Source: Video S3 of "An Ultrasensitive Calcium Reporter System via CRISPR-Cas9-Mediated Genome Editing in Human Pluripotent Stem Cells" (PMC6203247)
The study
The authors used CRISPR-Cas9 to insert the calcium sensor GCaMP6s at the AAVS1 locus of human H9 stem cells, differentiated them into cardiomyocytes, and tested whether the sensor can be used to characterise the cells' function, including under isoprenaline, a non-selective β-adrenoreceptor agonist.

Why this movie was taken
It is the bright-field recording of knockin-derived cardiomyocytes with 1 µM isoprenaline, one of a set with no drug, 1 µM and 10 µM, each with a fluorescence counterpart. Single panel, greyscale; no fluorescence is shown, so grey levels do not report calcium. The printed clock (apparently hours:minutes:seconds:frames) runs from 00:00:00:00 to 00:00:08:06, about 8 s. The black side bars are not image. No scale bar is visible.

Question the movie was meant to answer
Do the cells move during the recording with isoprenaline, and if so where in the field, how far and with what timing?

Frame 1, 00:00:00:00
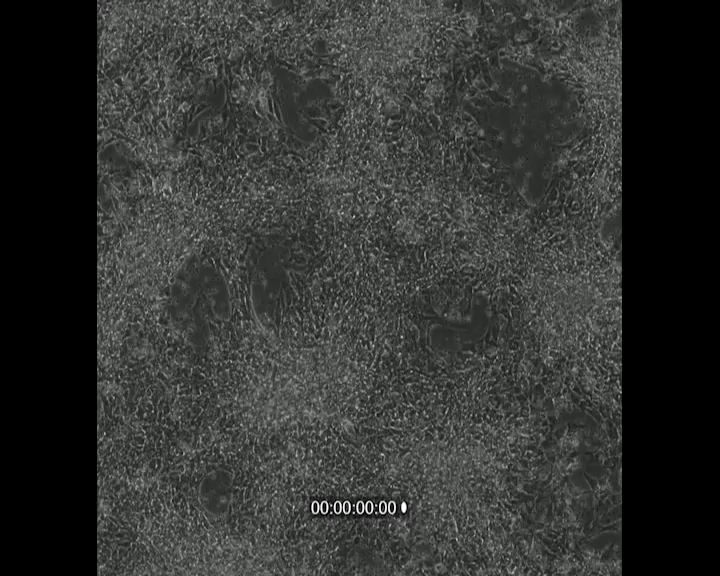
This is a sheet of cardiomyocytes derived from human H9 stem cells, packed into a nearly continuous layer whose refractile, granular texture makes individual cell borders hard to trace. The sheet is interrupted by smooth openings, probably bare substrate or very thin, flat cells. Elongated cells or fibres curve along several of their rims, as expected where a tissue under tension meets a free edge.

In such cells generally, spontaneous depolarisation opens L-type calcium channels, the entering calcium releases more from the sarcoplasmic reticulum, and calcium binding to troponin lets the myofilaments shorten. SERCA then pumps calcium back and the cell relaxes, while gap junctions pass excitation between neighbours. Isoprenaline, inferred here at 1 µM, acts through β-adrenoreceptors, cAMP and PKA to boost calcium cycling, which typically quickens beating and relaxation. GCaMP6s is not imaged here, so movement is the only readout, and the question is whether the tissue twitches, where and how regularly.

At time zero the sheet is intact and attached, with no obvious widespread rounding or detachment. A single still cannot show whether the cells are contracted or relaxed. The rims of the openings and the bright granules will serve as landmarks for any displacement.

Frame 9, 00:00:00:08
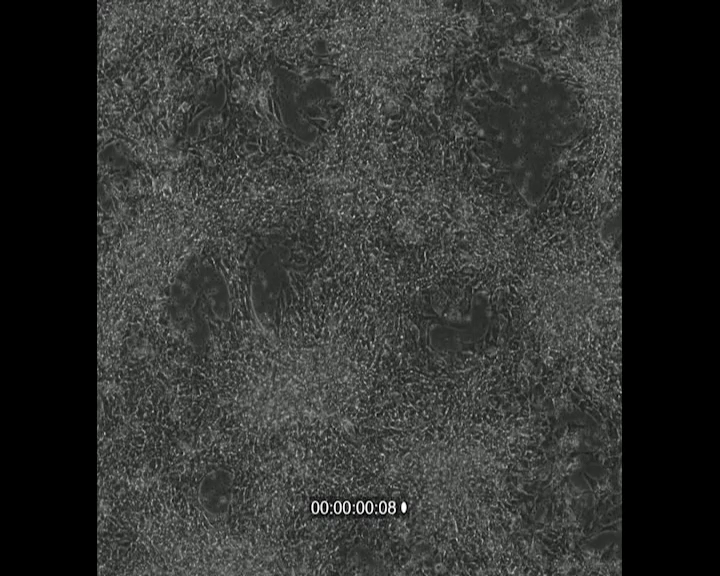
The sheet shows no resolvable contraction over these eight frame counts, which amount to less than a second of the printed clock. The rims of the openings, the elongated cells curving along them and the bright granules in the dense areas keep their positions. Slight changes in the fine texture are no larger than frame-to-frame compression noise, so they cannot be read as twitching.

The simplest guess is that the myocytes are between beats, with cytosolic calcium low and the myofilaments relaxed. Human stem cell-derived cardiomyocytes often beat about once a second or slower, and isoprenaline usually shortens the pause without abolishing it, so a quiet stretch this short is compatible with active tissue. Alternatively, the cells may be contracting almost isometrically, held by the substrate and their neighbours, with shortening too small to see at this magnification. It is too early to call the tissue quiescent or to judge any drug effect.

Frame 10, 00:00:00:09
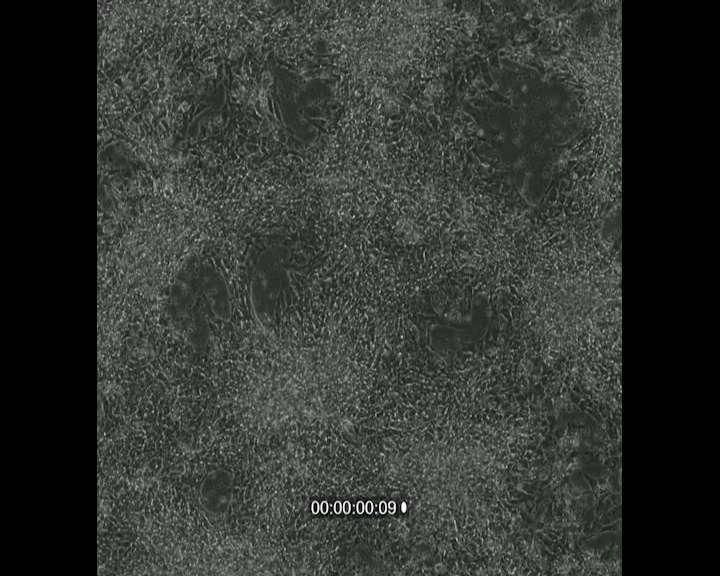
The cardiomyocyte sheet starts to beat: between 00:08 and 00:09 the tissue jumps out of its resting position, reaching nearly nine tenths of its full shortening in one displayed step. Patches of dense tissue are pulled inward from several sides while the cells between them are stretched, and these opposing directions, with almost no net shift of the field, show contraction rather than a bump of the dish.

The movement is small, about 0.06% of the field's width in the typical cell and about 0.2% in the most mobile patches. These lie in the dense tissue above the paired openings, between the largest opening and the field edge, and below the L-shaped opening. The opening floors hardly move, as expected of bare substrate or non-contractile cells, and the L-shaped rim moves much less than those patches. A rise this fast fits myofilaments throughout the coupled sheet being activated almost together, probably by one propagated action potential and the calcium release it triggers.

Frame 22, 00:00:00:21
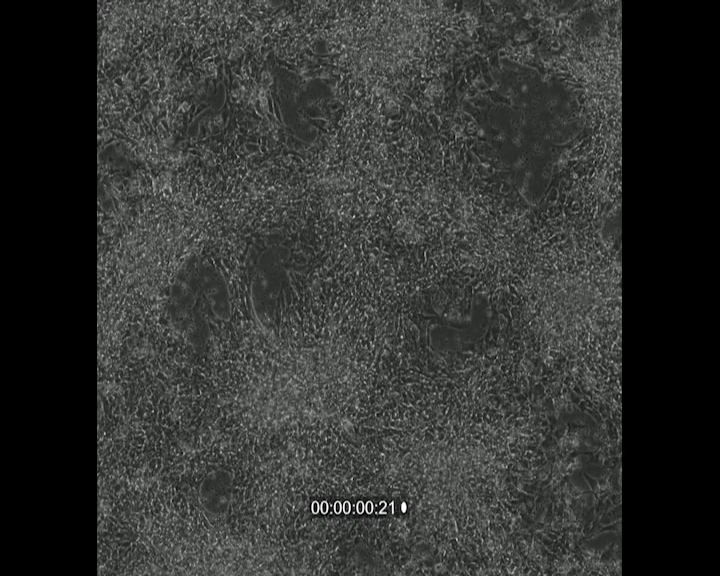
The cardiomyocyte sheet completes its first twitch. The cells reach peak shortening at about 00:12, hold it until 00:17, have given back nearly four fifths of it by 00:18 and are at rest again by 00:21. They therefore stay shortened for about 0.36 s, and the whole beat lasts just under half a second.

The abrupt release fits calcium being pumped away by SERCA, so that cross-bridges detach while stretched neighbours and the substrate pull the tissue back to its starting shape. Release is not simultaneous. Tissue around and just below the L-shaped opening has already returned at 00:18, while cells above the paired openings still hold part of their displacement. In other stem cell-derived monolayers on rigid surfaces, local contraction time courses differ although the action potentials are alike [PMC9299844], so uneven force and attachment are a likely cause here. Whether isoprenaline shortens this twitch cannot be told from one beat alone.

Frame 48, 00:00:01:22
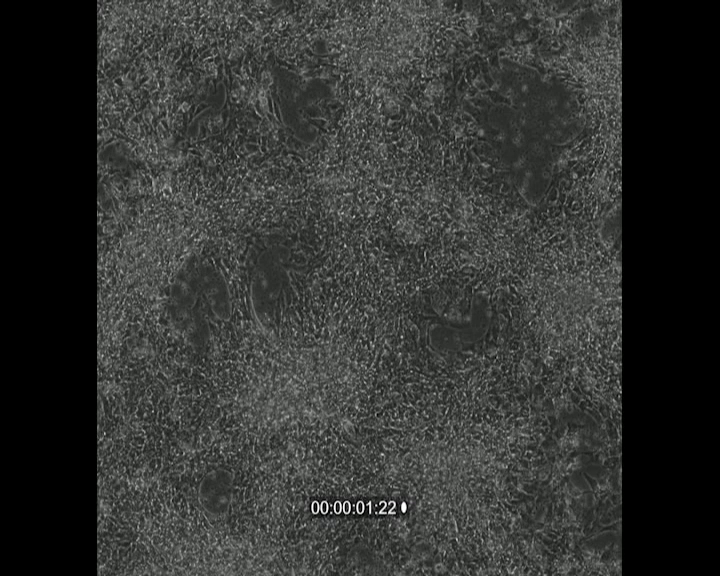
The cardiomyocytes rest between beats for this whole second. After the twitch that ended at 00:21, the tissue stays in its relaxed position, with no residual shift above about 3% of a beat, and neither the mobile dense patches nor the cells around the openings shorten again.

This is the mechanical diastole of a spontaneously active sheet. Cytosolic calcium is probably low, the sarcoplasmic reticulum is refilling and pacemaker currents are slowly bringing some cells back to threshold, though bright-field shows none of this directly. The complete return argues against tension building up or calcium overload holding the myofilaments partly active. A pause of a second or more is compatible with a slowly beating culture even under β-adrenergic stimulation, and one beat gives no rhythm yet.

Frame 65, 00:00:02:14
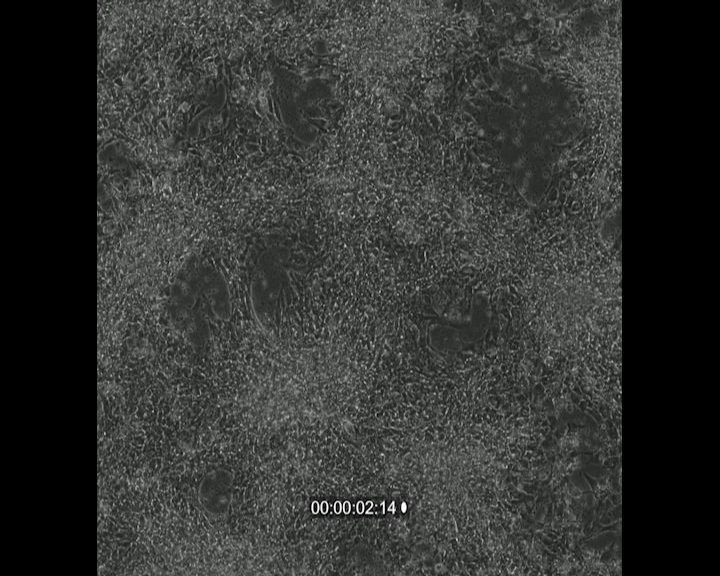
The cardiomyocyte sheet stays relaxed for another 0.7 s. The tissue holds its resting position throughout, so the pause since the first twitch ended now lasts about 1.7 s, much longer than the half-second beat itself.

The steadiness shows that relaxation was complete and that there is no slow creep or tightening before the next excitation. No small group of myocytes contracts on its own during the pause, at least not enough to resolve, which suggests that mechanical activity here is tied to beats shared across the coupled sheet rather than to independent foci. The likely limit on the rate is the pacemaker cells' slow depolarisation, which movement cannot report. One beat still gives no interval from which to judge isoprenaline.

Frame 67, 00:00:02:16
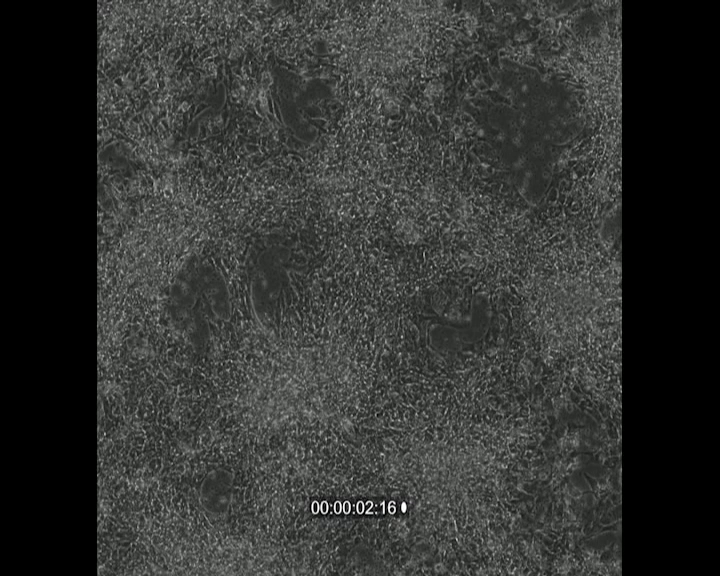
The cardiomyocyte sheet beats a second time. Between 02:15 and 02:16 the tissue moves from rest to about 95% of its full displacement, 2.3 s after the first beat began. The same patches move in the same directions and by the same amount as before, including the tissue just outside the L-shaped opening and the dense patches farther away.

This repeatability means that each beat recruits the same contractile map, with strong patches shortening and the same neighbours being stretched. It also identifies the change as contraction, because random image noise would not reproduce a displacement pattern. The sheet responds nearly as one, which fits gap-junction coupling spreading each action potential within a few hundredths of a second, faster than this recording can follow. The interval corresponds to about 26 beats per minute, though one interval cannot show regularity.

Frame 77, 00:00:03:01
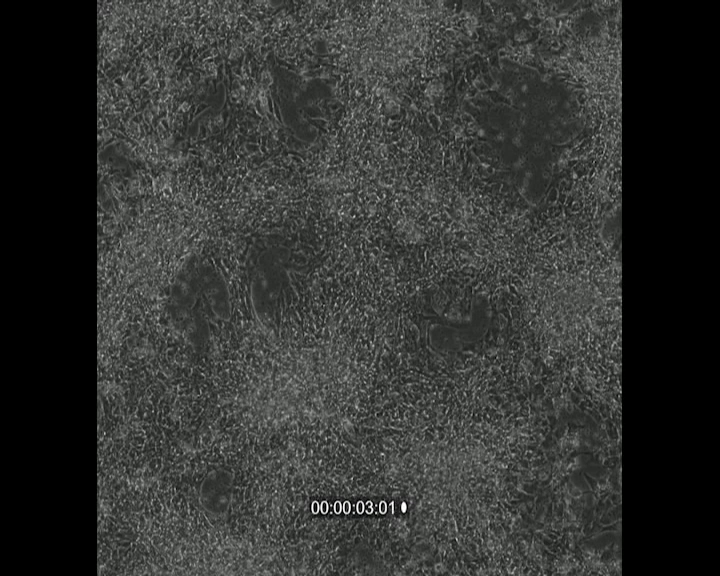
The cardiomyocytes hold their second contraction and then relax. Shortening peaks at about 02:18, is kept until 02:23, falls to about 70% at 02:24 and to less than a tenth by 03:01, so the tissue is shortened for roughly 0.4 s.

The release is uneven and follows the same order as in the first beat. At 02:24 the tissue above and just below the L-shaped opening is already back near rest, while the dense tissue above the paired openings and beside the largest opening is still almost fully displaced. A repeated regional order points to a stable property of the tissue, such as local force, calcium decay or attachment. In modelled stem cell-derived monolayers on rigid surfaces, cells with more calcium shorten while neighbours with less are stretched [PMC9299844], which could produce such staggered release. Movement alone cannot say which property dominates.

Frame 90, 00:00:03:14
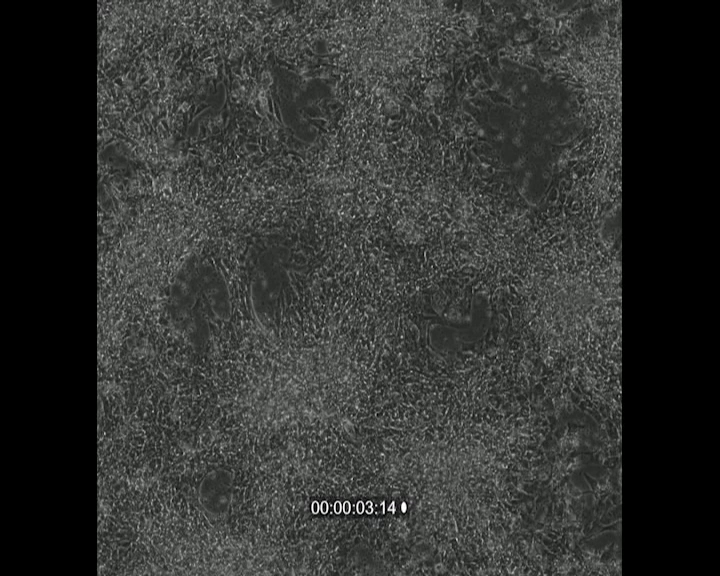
The cardiomyocyte sheet finishes relaxing and returns to rest. The last few per cent of displacement disappear by 03:03, giving a second twitch of just under half a second, and the tissue then stays in its resting position to the end of this half-second window.

The cells return to the same positions they held before the beat, so the contraction is fully reversible and leaves no permanent slip of the cells on the substrate. This fits myocytes that clear calcium completely between beats, with SERCA and sodium-calcium exchange probably sharing the work. The pause now beginning is the second diastole. There is no early extra contraction, as might occur if β-adrenergic stimulation were triggering premature calcium release.

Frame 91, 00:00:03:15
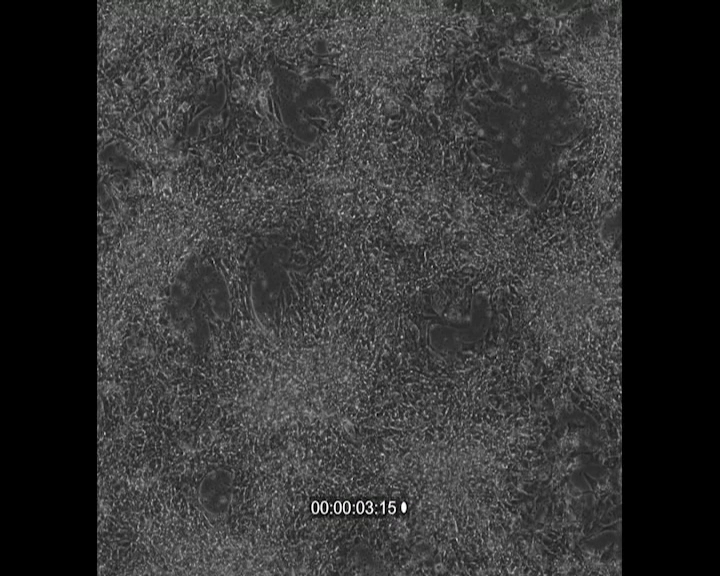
The cardiomyocyte sheet remains at rest over this single step of about 0.04 s. The fine grain is redrawn across much of the tissue at once, but none of the patches that move during beats is displaced, so this is image compression rather than myocytes shortening. The sheet is about half a second into its pause, and nothing suggests an early beat.

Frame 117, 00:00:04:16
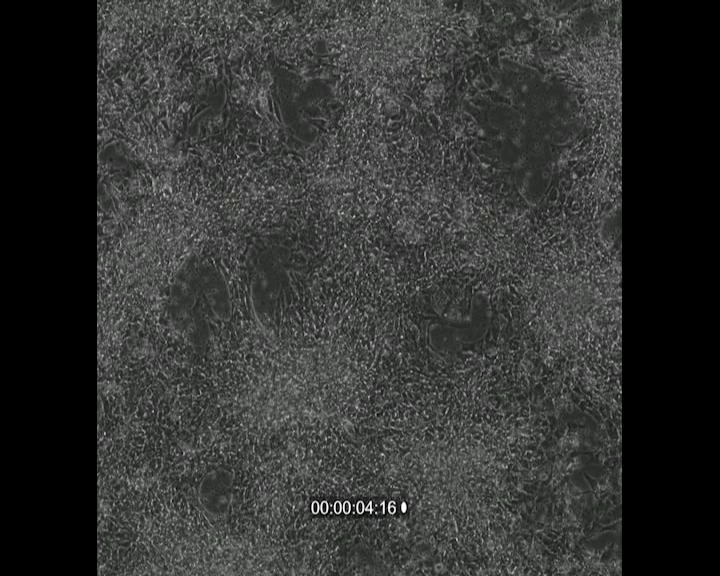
The cardiomyocyte sheet rests for about another second. No patch leaves its relaxed position by more than a few per cent of a beat, so the pause since the second twitch ended has now lasted about 1.5 s.

This second pause resembles the first, with complete relaxation, no slow tightening and no local extra contractions. The sheet thus alternates short twitches with long quiet periods, as expected when a few pacemaker-like cells set a slow rhythm and the rest of the coupled tissue waits for them. If the first interval is typical, another beat should come within the next second. Stillness here is mechanical only, because bright-field does not show whether calcium rises faintly between beats.

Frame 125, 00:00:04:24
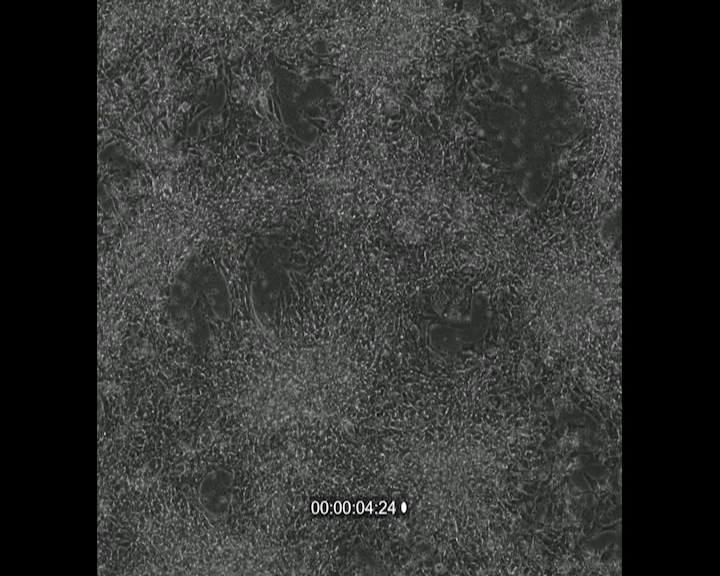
The cardiomyocyte sheet stays relaxed over these 0.3 s, which brings the pause since the second twitch to about 1.8 s. The tissue keeps its resting position at each step, with no lasting shift in the mobile dense patches.

The pause already matches or slightly exceeds the first one, so the next beat is about due if the pacemaker is regular. Nothing mechanical announces it: the sheet does not tighten gradually, which fits excitation arriving as an all-or-none action potential rather than force building up slowly.

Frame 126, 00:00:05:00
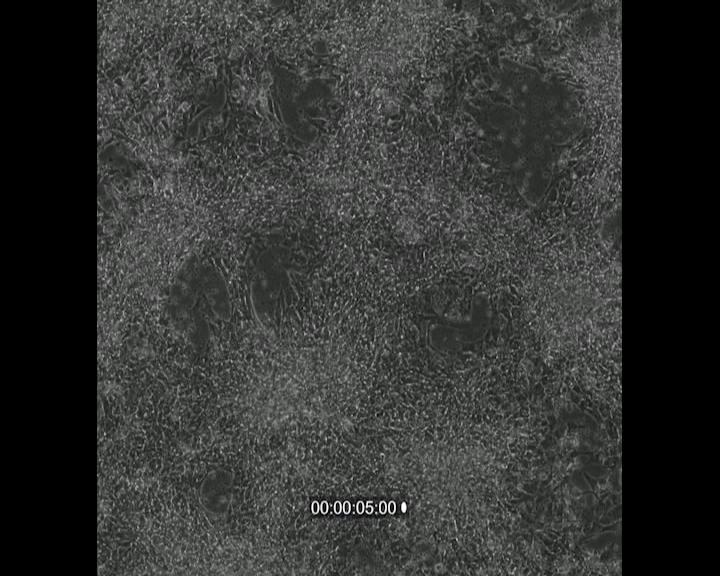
The cardiomyocyte sheet beats a third time. At 05:00 the tissue jumps from rest to about 95% of its full displacement in one displayed step, 2.4 s after the previous beat began. The dense tissue between the L-shaped opening and the lower openings takes part, as do the stronger patches elsewhere, all in the directions seen in the first two beats.

Two successive intervals of about 2.3 and 2.4 s show a steady rhythm near 26 beats per minute, as a stable pacemaker driving coupled myocytes would produce. The amplitude is also unchanged, so each action potential probably releases a similar amount of calcium. The opening floors and rims near the weaker tissue barely move, because force there is small or held by the attachment to the substrate.

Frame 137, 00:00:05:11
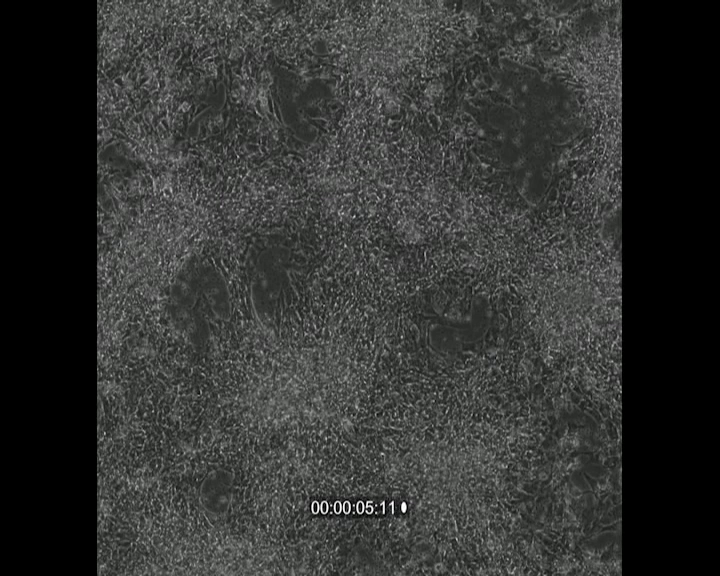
The cardiomyocytes hold their third contraction and begin to let go. The tissue stays close to full shortening from 05:02 to 05:08, and by 05:09 only about a third of the displacement remains, where it still stands at 05:11. They have been shortened for about 0.36 s, as in the first beat.

The remaining displacement is not shared equally. Tissue around and just below the L-shaped opening is already back at rest or slightly past it, whereas the cells above the paired openings and along one flank of the dense patch are still partly pulled. The overshoot is probably passive: a patch that has stopped contracting is stretched by neighbours that have not. The third appearance of this order makes it a fixed feature of the tissue rather than chance.

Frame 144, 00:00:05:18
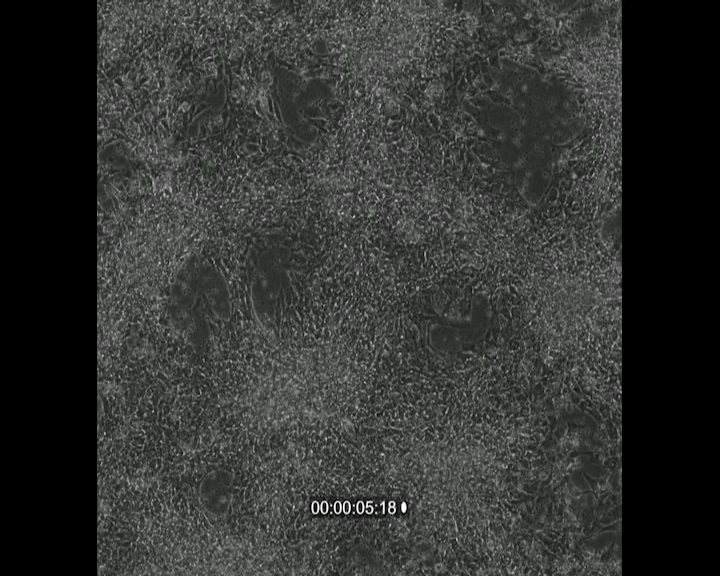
The cardiomyocyte sheet completes its third relaxation. At 05:12 the remaining third of the displacement is gone, so this twitch also lasted about 0.48 s, and the tissue then holds its resting position to 05:18.

The late-releasing regions return together with the last of the early ones, which ends the tug-of-war between neighbouring patches. Full recovery within half a second implies that calcium is cleared quickly enough for complete cross-bridge detachment well before the next beat. Fast relaxation is what PKA phosphorylation of phospholamban and troponin I would promote under isoprenaline, but these molecules are not seen here.

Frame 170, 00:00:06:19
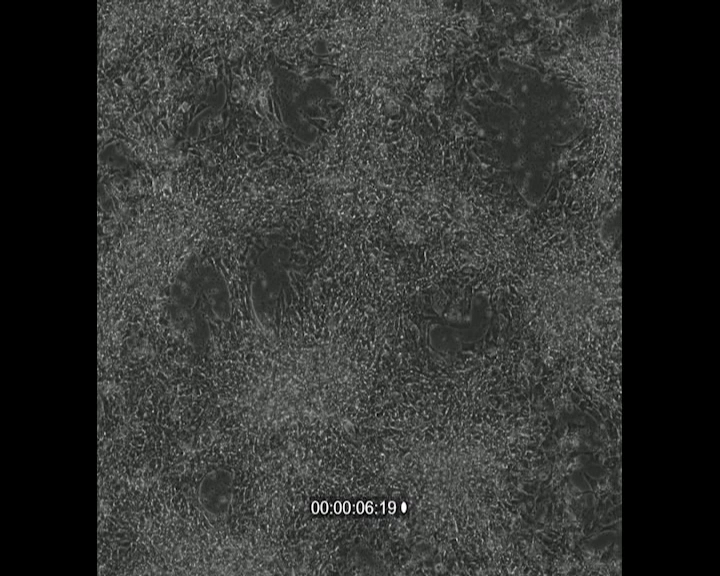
The cardiomyocyte sheet rests for this whole second, the third such pause. The tissue keeps its relaxed position, with no displacement above about 2% of a beat and no local group contracting out of turn.

The pause again far outlasts the twitch, so the rate is set by how slowly the pacemaker cells return to threshold and not by how quickly the myocytes contract and relax. Isoprenaline would be expected to steepen that slow depolarisation and shorten the pause. The absence of stray local twitches suggests that excitation remains well coupled and that the drug is not provoking obvious extra beats in this window.

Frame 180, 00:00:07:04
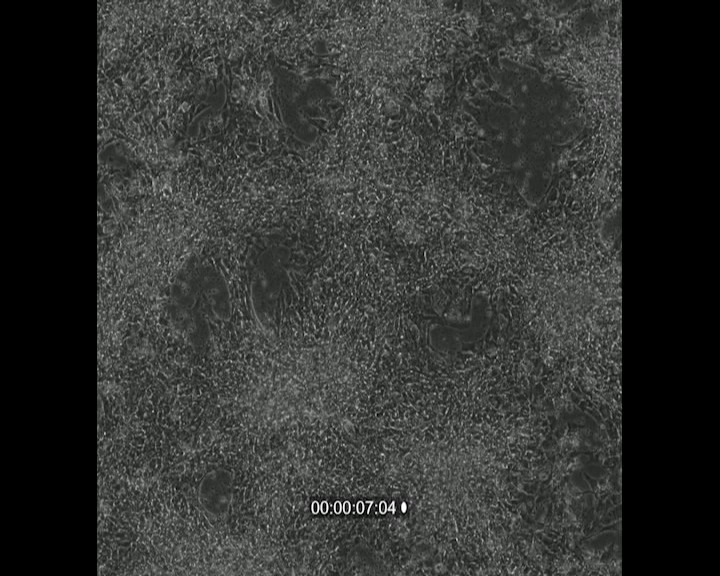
The cardiomyocyte sheet stays relaxed over these 0.4 s, so the pause since the third twitch reaches about 1.7 s, close to the earlier two. No patch is displaced by more than a few per cent of a beat.

With two earlier intervals of about 2.3 and 2.4 s, a fourth beat is now due. The resting tissue shows no gradual tightening ahead of it, consistent with contraction being switched on by an abrupt calcium release rather than by a slow rise.

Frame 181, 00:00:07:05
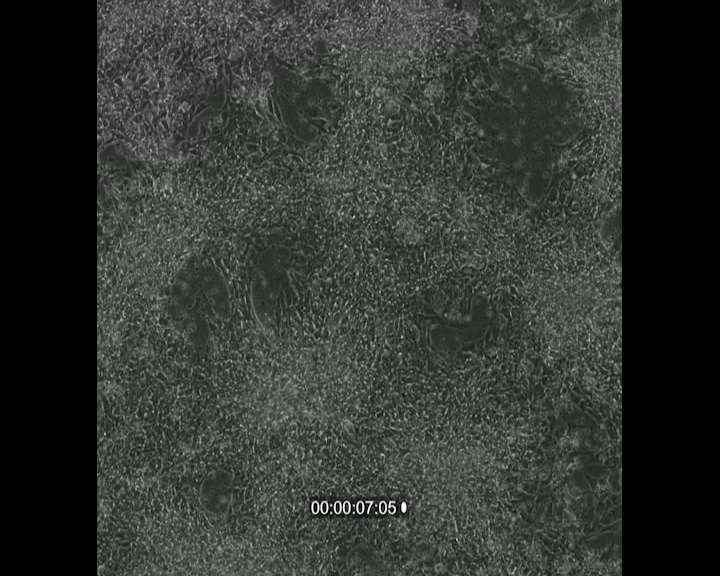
The cardiomyocyte sheet begins its fourth beat. At 07:05 the tissue has moved about half of its full displacement, 2.2 s after the third beat began, so the rhythm holds. This step catches the shortening part-way, which the earlier beats passed through too quickly.

The tissue does not shorten evenly. Cells above the L-shaped opening, just below it and beyond its outer side are already at or near full displacement, while the flank of the dense patch nearest the small round opening is still at rest or briefly pulled the other way, and other regions lie between. These early regions are the same ones that let go first in previous beats. That order could reflect the direction of excitation, or stronger and faster myocytes stretching slower neighbours; without voltage or calcium in this recording the two cannot be separated.

